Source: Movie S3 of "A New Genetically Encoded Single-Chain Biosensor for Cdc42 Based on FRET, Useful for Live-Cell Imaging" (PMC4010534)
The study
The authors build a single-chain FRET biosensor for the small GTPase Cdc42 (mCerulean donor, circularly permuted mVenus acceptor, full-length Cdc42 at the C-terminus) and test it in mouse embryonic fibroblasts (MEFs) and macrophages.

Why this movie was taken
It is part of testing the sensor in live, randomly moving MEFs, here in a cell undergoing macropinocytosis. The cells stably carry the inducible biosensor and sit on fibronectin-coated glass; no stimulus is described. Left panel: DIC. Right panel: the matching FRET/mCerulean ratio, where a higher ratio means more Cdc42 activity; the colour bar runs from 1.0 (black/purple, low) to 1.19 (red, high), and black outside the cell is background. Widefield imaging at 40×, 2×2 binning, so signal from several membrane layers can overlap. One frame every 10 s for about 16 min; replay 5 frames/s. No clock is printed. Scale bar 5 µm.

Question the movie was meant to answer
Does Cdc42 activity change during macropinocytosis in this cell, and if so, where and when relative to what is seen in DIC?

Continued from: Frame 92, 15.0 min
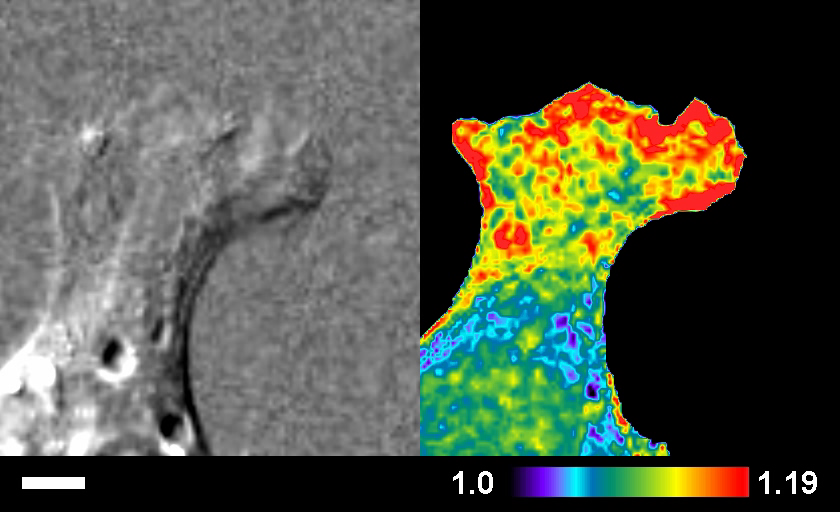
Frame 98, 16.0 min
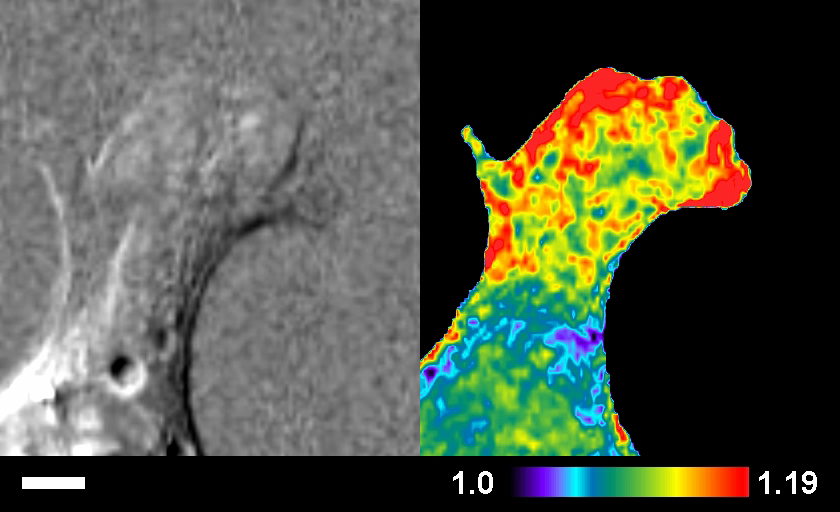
The cell merges its front and corner lobe into one broad protrusion while its outer flank withdraws. Membrane fills the notch between them, mostly by 15.2 min, and Cdc42 activity saturates widely there until 15.3 min. A fold rises along the corner lobe's outer edge in those same frames, then sharpens and lengthens; activity inside the lobe drops from 15.5 min as its advance stalls. Here folding begins while Cdc42 is still active, and inactivation follows. The front meanwhile regains a continuous active band and advances about 1 µm.

The outer flank retracts about 3 µm, leaving a thin spike, probably a retraction fibre, with an unreliable ratio. The short-lived protrusion at the far end of the rear edge is withdrawn by 15.3 min.

One large vacuole moves about 1.5 µm inward with a moderate spot from 15.2 to 15.8 min, while the edge is also highly active; the other leaves the field.

Overall, activity tracks spreading edges most consistently, varies during folding, and flickers beside macropinosomes long after they round. No closure was seen directly, so its relation to sealing stays unresolved.

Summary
This fibroblast repeatedly extends flat sheets, folds some into ruffles and lets most collapse. Cdc42 activity shifts with these cycles. Ruffles present at 0.0 min reorganise into compact rings by 1.3–2.0 min, and round vacuoles, most likely macropinosomes, are evident by 2.8–3.5 min. They move inward, as macropinosomes do in other cells (PMC4179697), and remain visible for minutes.

Meanwhile the main protrusion moves from the corner to the front (1.3–3.5 min), to the corner's rear sheet (4.9–6.6 min), then back to the front (6.6–8.6 min). It then passes among the corner projections, with a brief second site on the rear edge (11.4–15.3 min), and the front and corner lobes merge by 16.0 min. Activity across the front is high until about 4 min, falls to cell-body levels by 7 min and recovers after 12 min; the visible cell area shrinks about 40% between 3.5 and 12.5 min. The cell body's ratio creeps upward throughout, as in two other cells filmed, but much less than the late rise at the front. Later ruffles leave no visible large vacuoles. Cdc42 probably supports actin assembly during spreading, while GTP hydrolysis could lower activity afterward, but neither mechanism is imaged.

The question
Partly. Cdc42 activity changes locally during this episode. It falls across the early corner fold (1.3–2.0 min) as rings form, while nearby flat edges stay high. A higher-ratio spot accompanies the older ring from about 0.5 min and is highest at 2.0–3.0 min, as the vacuole rounds and moves inward; its later fall partly follows the falling surroundings. The corner vacuole gains a spot from about 2.3 min, which fluctuates and is strongest at 5.9–7.9 and 9.1–9.6 min.

Activity therefore does not follow one fixed course after rounding. Closure is never seen directly, the scale saturates, and membrane layers overlap, so timing relative to sealing and causation remain unresolved.

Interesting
Activity begins to rise before outgrowth at the front (6.3 versus 6.6 min), the second projection and the corner tip. Across the whole front, however, activity and edge speed peak together within the 10 s frame interval, while the rate of activity increase leads speed by 20–30 s. This fits other cells, where activity peaks just after speed and speed may follow the rate of activation (PMC10297213). Confidence is moderate; test by local optogenetic activation.

After allowing for the consistent panel offset, the spots lie over vacuoles. Cdc42 may be reactivated on macropinosomes, or thin cytoplasm or a focus mismatch between channels may raise the ratio. Association is fairly certain, location is not; test with a GTP-binding-deficient sensor, which gave a flat ratio in a related design (PMC4766498), plus a membrane marker, dextran and confocal sections.

The corner's concave rear edge stays high until about 7 min beside a low internal band, then fades along its upper part by 11.6 min. Cdc42 could support actomyosin there through MRCK, which colocalises with active Cdc42 at the rear of keratinocytes (PMC10881163). Confidence is low because thinness or channel misregistration could contribute; test with myosin imaging, MRCK inhibition and registration controls.

